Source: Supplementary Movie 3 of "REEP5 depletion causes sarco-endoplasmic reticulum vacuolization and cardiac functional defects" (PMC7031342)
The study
The authors ask what REEP5, a protein of the sarco-endoplasmic reticulum, does in heart muscle cells. They lower or remove it in cultured mouse heart cells, in mice and in zebrafish, and examine cell structure and heart function.

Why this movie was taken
It belongs to the zebrafish knockdown experiments. The embryo was injected at the one-cell stage with about 1 ng of a morpholino that blocks REEP5 translation, and filmed alive at 96 h post fertilization. Supplementary Movies 1 and 2 show control embryos of the same age. This is a single bright-field view with no fluorescent marker; embryos were treated with PTU to remove pigment. The methods give a Zeiss AXIO Zoom V16 at x63. The heart has two chambers, an atrium and a ventricle, but nothing in the frames labels them. View direction, frame interval and scale are not stated; many frames are repeats (about 110 distinct of 509).

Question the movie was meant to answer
In an embryo with REEP5 knocked down, how does each heart chamber beat, how do the two beats relate, and what is the blood flow like?

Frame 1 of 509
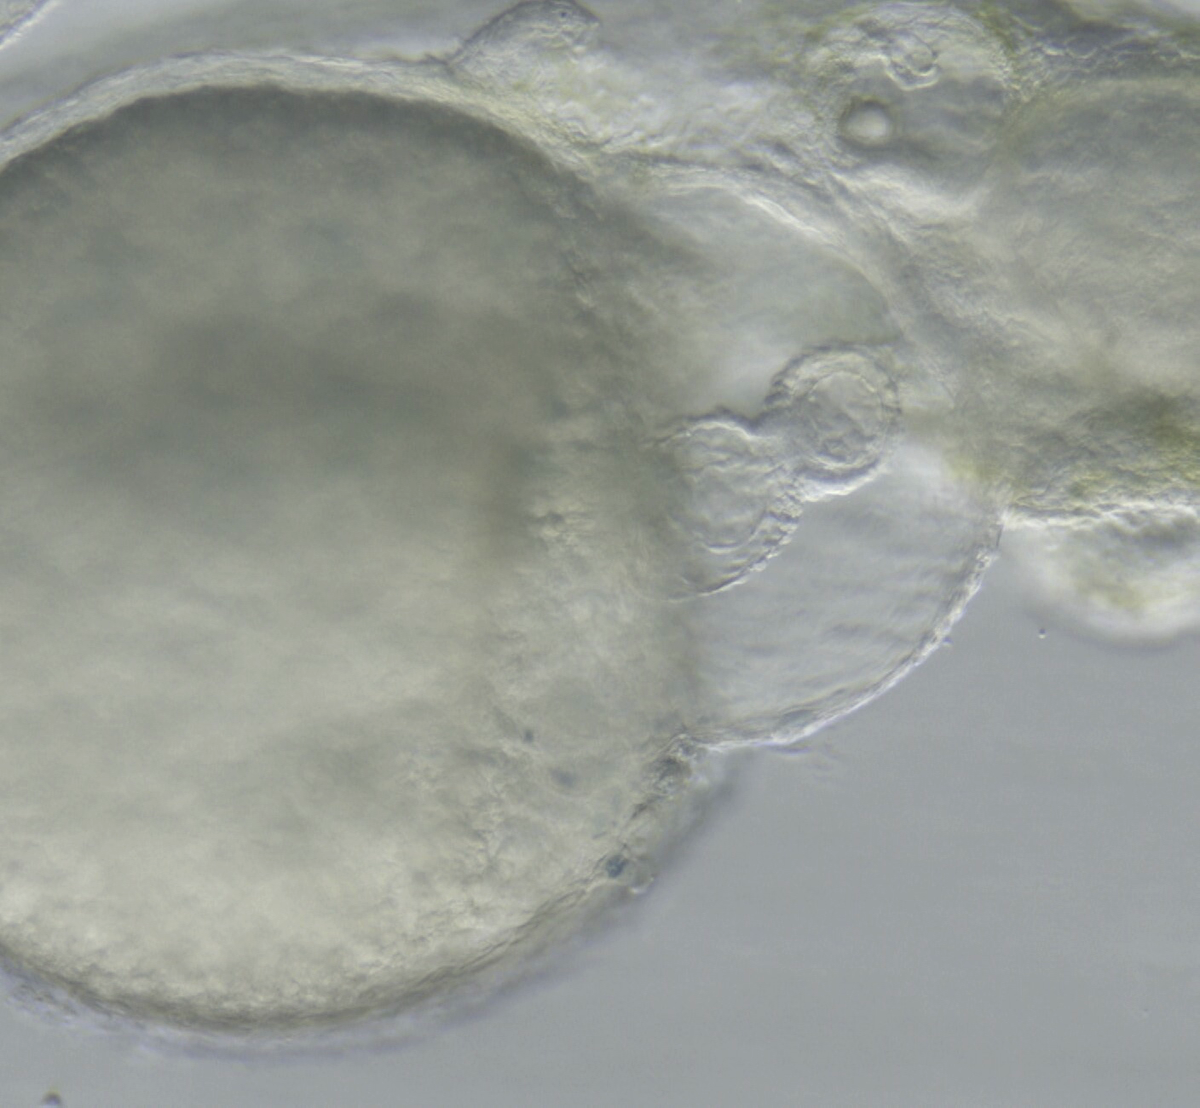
This embryo's heart is a two-chambered pump hanging in a fluid-filled pericardial cavity between yolk and head. Venous blood normally enters the atrium from over the yolk, crosses the atrioventricular canal and is ejected by the ventricle toward the gill arches, each atrial beat followed, after a short canal delay, by one ventricular beat. In each cardiomyocyte the sarcoplasmic reticulum helps supply and retrieve the calcium that drives contraction. REEP5 resides in that membrane, so the knockdown asks whether losing it weakens the beat or uncouples the chambers.

The heart already looks abnormal: the pericardial cavity is swollen with clear fluid, its outer wall bulging well away from the heart, which is pericardial oedema. The chambers are small and strung almost in line from yolk to head, joined at a narrow waist that is probably the canal, suggesting incomplete looping. From position, I take the chamber against the yolk as the atrium and the rounder, thicker-walled one nearer the head as the ventricle. An inner contour, probably endocardium, bounds the ventricular lumen, and neither chamber shows an obvious dense mass of blood cells. The yolk remains large for 96 h, which fits delayed development or poor circulation. One frame cannot reveal rhythm or flow, and oedema is also a common nonspecific morpholino effect.

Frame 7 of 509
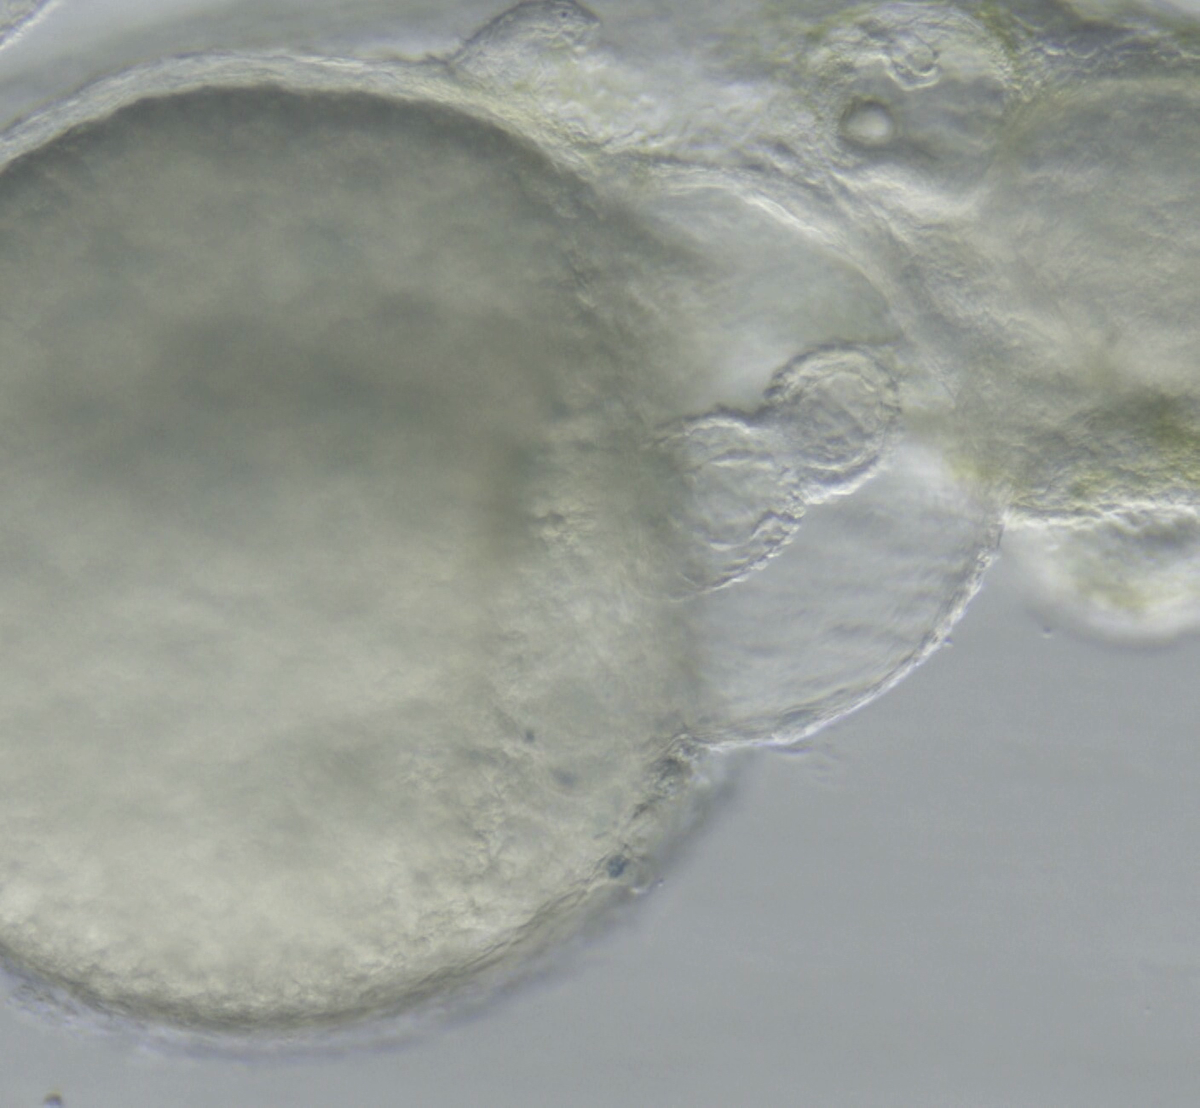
The heart is moving, but this is probably a ventricle settling after it was filled, not a ventricular contraction. The change lies in the inner lining: the ventricle's rounded luminal contour becomes less open and more oblique, while its outer wall holds its position, so there is no sign that ventricular cardiomyocytes have shortened. Beside it the atrium's shoulder next to the canal rises slightly and its inner folds rearrange, as expected if the atrium is refilling. Some fluid may be slipping back through the canal, or the soft lining may simply be recoiling; with only two stages of the beat I cannot separate these.

The inner and outer contours stay clearly apart in both chambers. The gap may hold cardiac jelly, the matrix between endocardium and myocardium, which normally thins as the heart matures; keeping it would suit delayed development. I see no blood cells crossing the canal, and the oedema is unchanged. The strength of the ventricle's own beat, and any effect of REEP5 loss on it, cannot yet be judged.

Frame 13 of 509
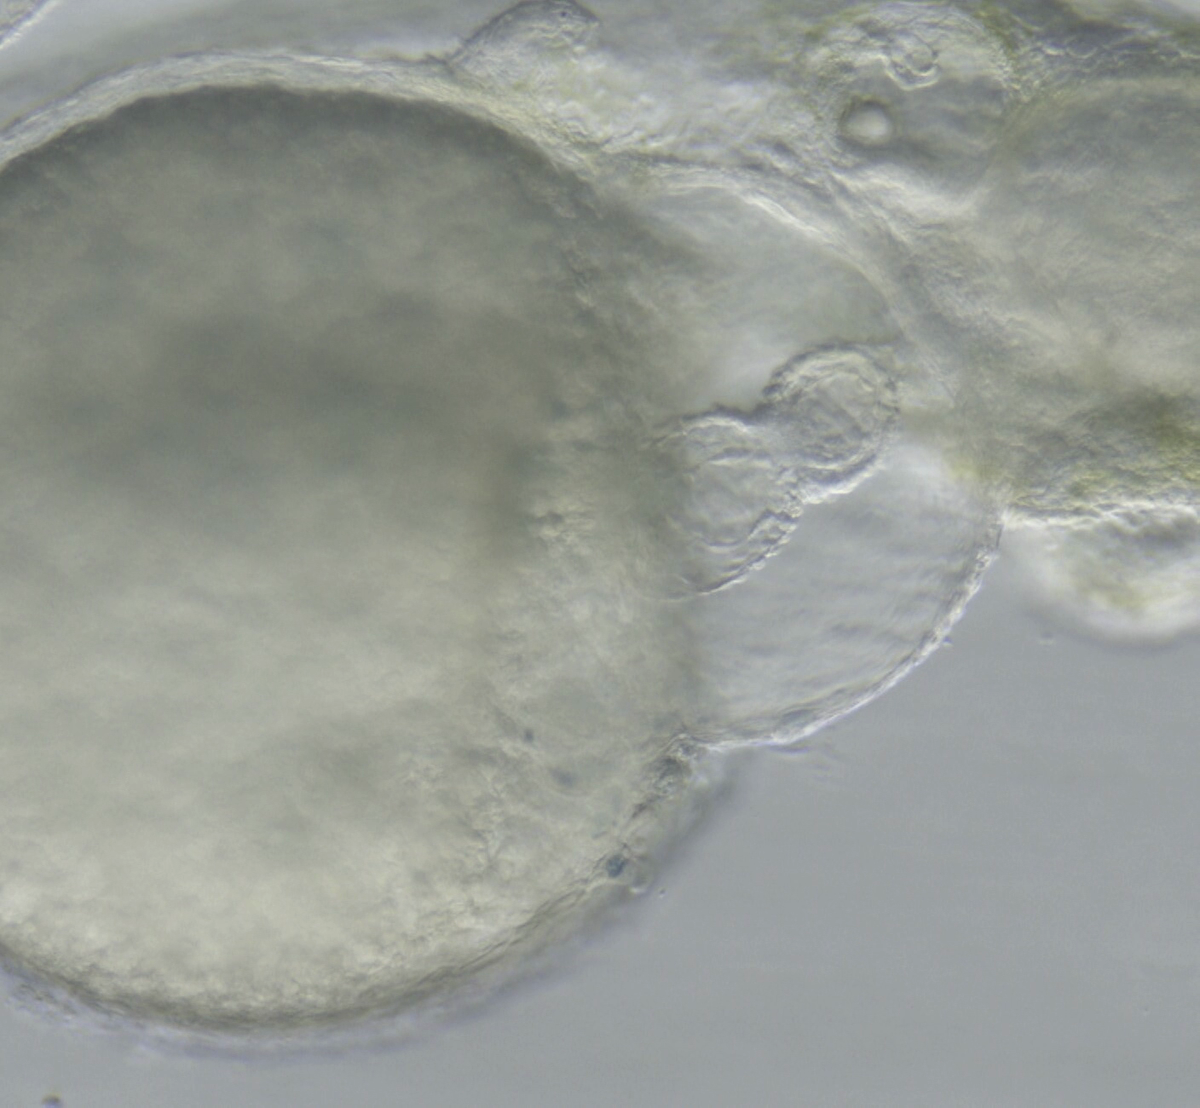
Both chambers are nearly still over this interval, so the heart is probably resting between beats. The ventricle's lumen becomes only slightly more oblique, finishing the change already under way, and its outer wall does not move inward. The atrial folds, the lining beside the canal and the atrial outer edge also hold their positions. A lining that creeps while the muscle wall stays put fits passive recoil better than cardiomyocyte shortening.

The stillness suggests that cells in both chambers are relaxed, with calcium already cleared from the cytosol, partly into the sarcoplasmic reticulum where REEP5 sits. Without a known frame interval, and with repeated frames, I cannot call it a prolonged pause or arrhythmia. No blood cells visibly cross the canal, and the pericardial swelling is unchanged.

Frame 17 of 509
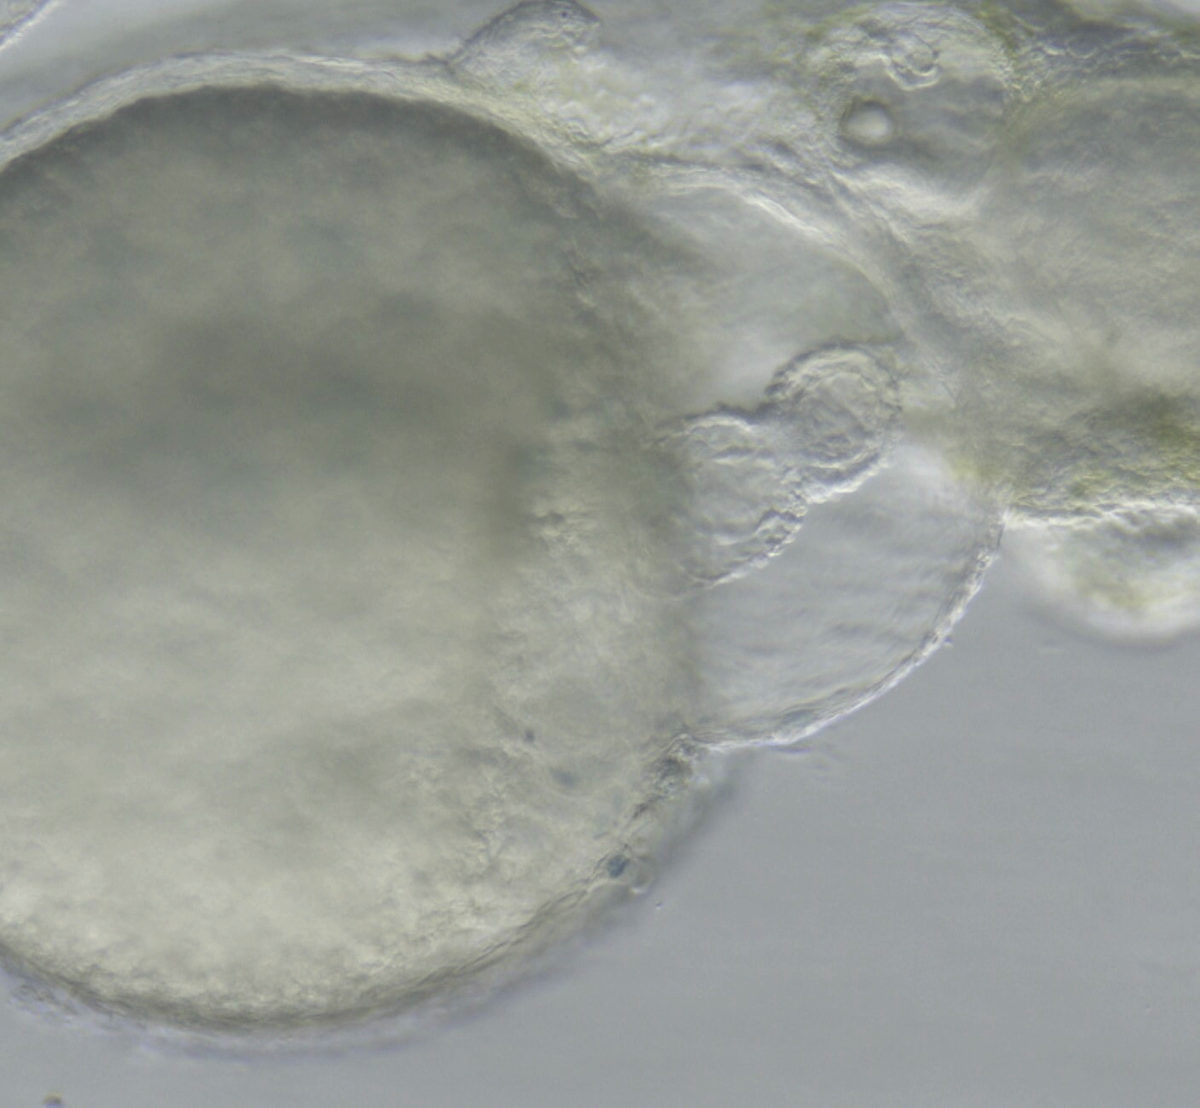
The atrium may be just beginning its beat, while the ventricle stays at rest. After near stillness the atrium's free lower wall, facing the pericardial fluid, tucks inward very slightly and the lining above it shifts, but the shoulder next to the canal has not moved. If this is contraction, the first atrial cardiomyocytes to shorten lie in the free wall away from the canal, and the impulse has yet to sweep toward the ventricle. The movement is so small that a passive shift remains possible.

The ventricle keeps its oblique luminal contour and its outer wall barely moves, so there is no sign yet of either filling or squeezing. The earlier stillness therefore still reads as a rest between beats. The test of coupling will be whether a full atrial squeeze is followed by inward movement of the ventricle's outer wall. I still cannot make out blood cells crossing the canal.

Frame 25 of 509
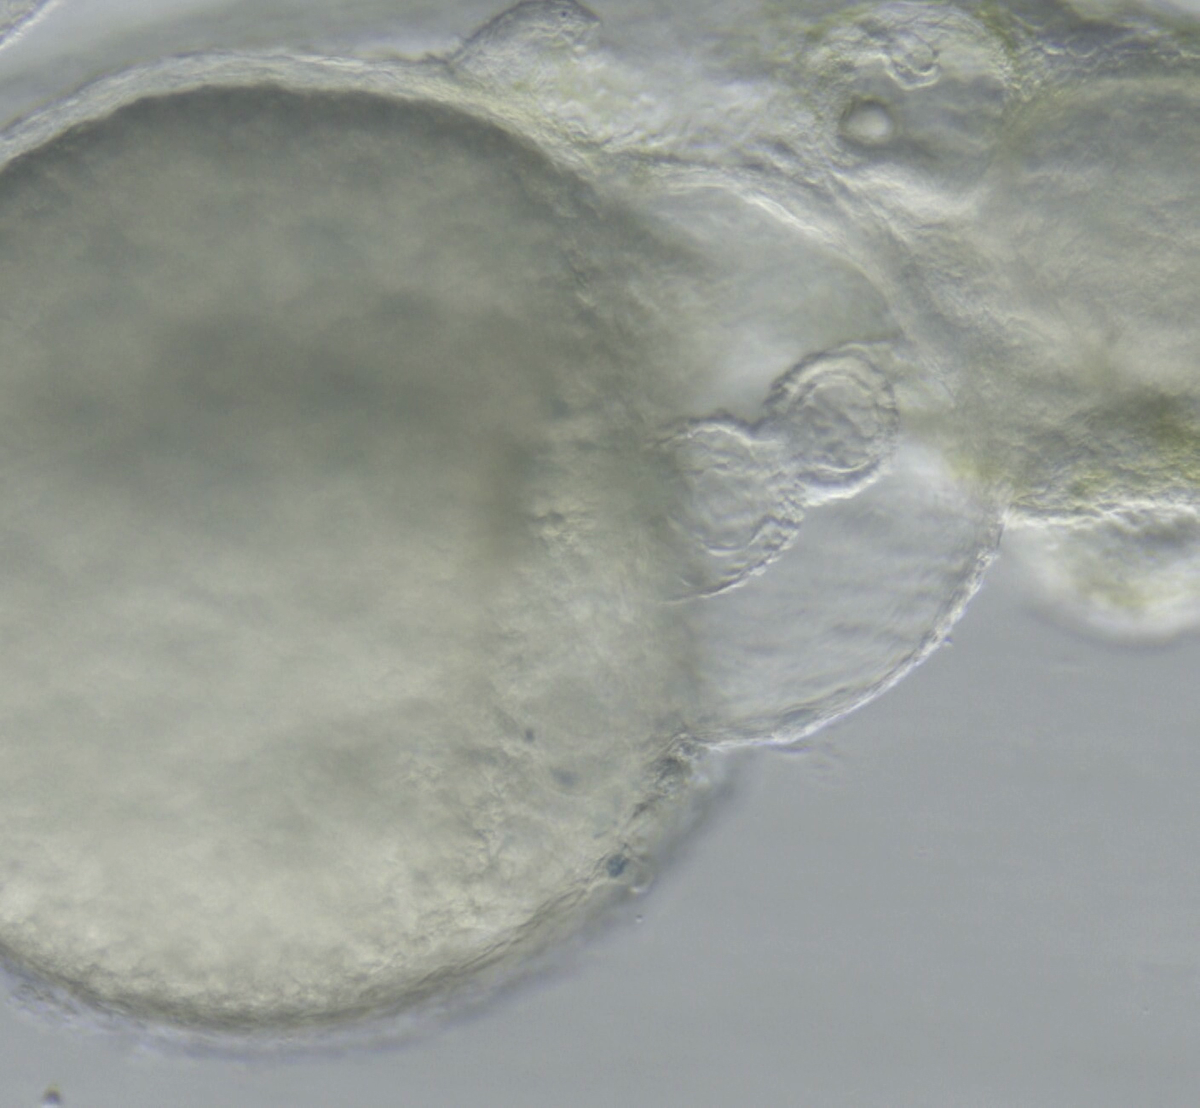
The atrium appears to finish its squeeze, and the ventricle then probably contracts as the atrium refills: the follow-up beat needed to suggest that the chambers are coupled. First the atrium's upper wall sinks and flattens toward the canal while the ventricle stays full and round. In the last step that atrial wall domes out again and its lining opens into a rounder space. At the same time the ventricle's luminal contour draws inward, widening the band between it and the outer wall, and the waist between the chambers deepens.

This alternation fits an impulse that crosses the canal after a delay, so one conducted beat is plausible, though a single cycle cannot establish a regular one-to-one rhythm. Again the ventricle's lining moves much more than its outer outline, so output is probably small. Cardiomyocytes can still be triggered to contract, but weak calcium release, underfilling and immature structure all remain possible. I cannot follow any blood cells through the canal or outflow.

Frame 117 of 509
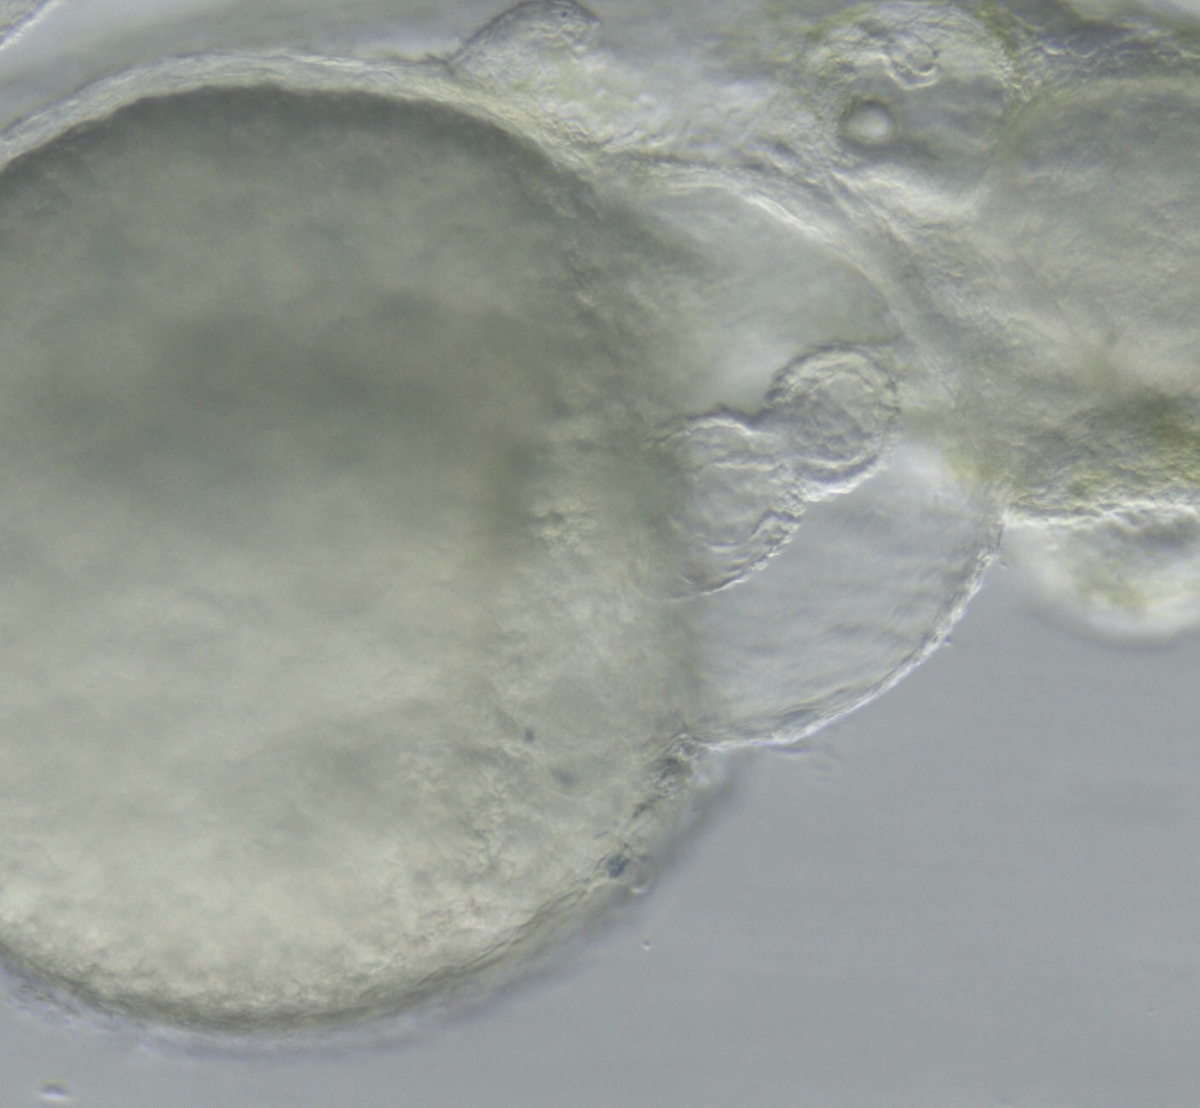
The ventricle now answers only some of the atrium's beats: one squeeze for every three atrial contractions in this stretch. The squeeze that was starting at frame 25 completes, with the upper and lower outer walls both pulled in and the lumen collapsed to a small oblique space, and it has let go by frame 40. The atrium then contracts near frames 40, 64 and 88, about 23 frames apart. After the first two the ventricle's outer wall does not shorten; its lumen only rounds out and settles again. After the third it squeezes, 67 frames after the last squeeze began. The atrium beats once more near frames 107 to 112, and by frame 117 the ventricle has again not replied.

This looks like partial atrioventricular block: the pacemaker and atrium keep firing, but most impulses fail at the canal or meet a ventricle that cannot respond. In the zebrafish breakdance mutant, delayed ventricular repolarisation lets only every other atrial beat through (PMC7844309); a similar but deeper failure is possible here. No stream of blood cells is visible, and the oedema and near-linear heart are unchanged.

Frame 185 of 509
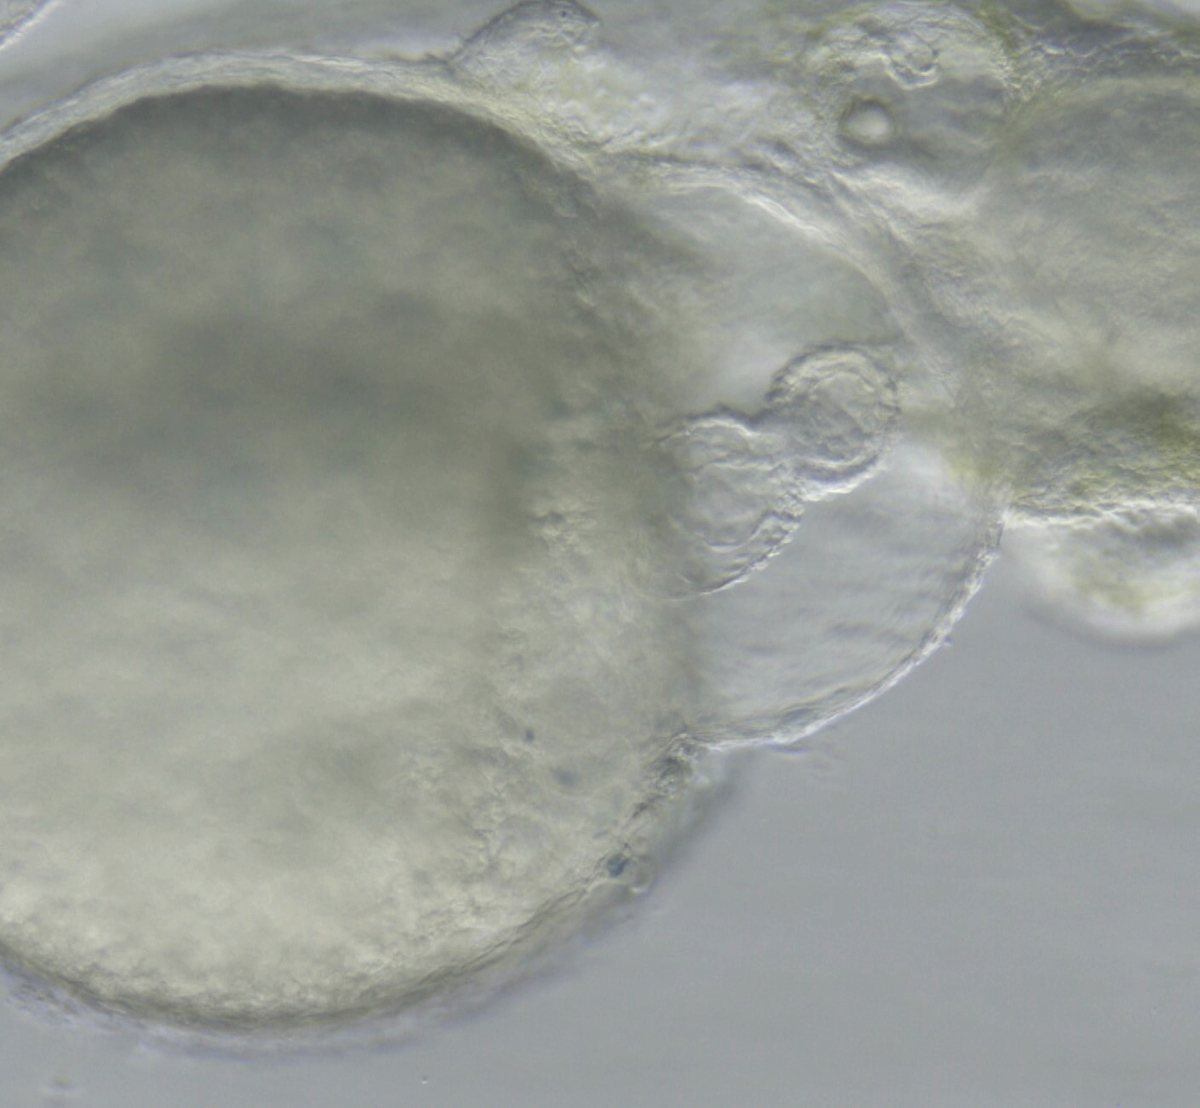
The dropped ventricular beats continue in the same pattern. The atrium contracts three times, near frames 131, 155 and 174 to 181, and the ventricle squeezes only once, after the second of these, with its outer wall fully drawn in near frame 164. That is about 70 frames, or three atrial beats, after its previous squeeze. The first and third atrial contractions shift the ventricle's lining but not its outer wall in the way a squeeze does. The last beat also shows how the atrium contracts: its free lower wall tucks in while the shoulder by the canal still bulges, then the shoulder sinks as the wave reaches the canal.

Because the squeeze again comes directly after an atrial beat, rather than at a random moment, some impulses probably do cross the canal; a ventricle beating wholly on its own should drift relative to the atrium. When it does contract, calcium release must be able to shorten many cells together, so the rarer ventricular beat is not simply paralysis. The ventricle's granular texture returns almost unchanged at the same phase, so it is probably tissue rather than passing blood cells. The oedema persists.

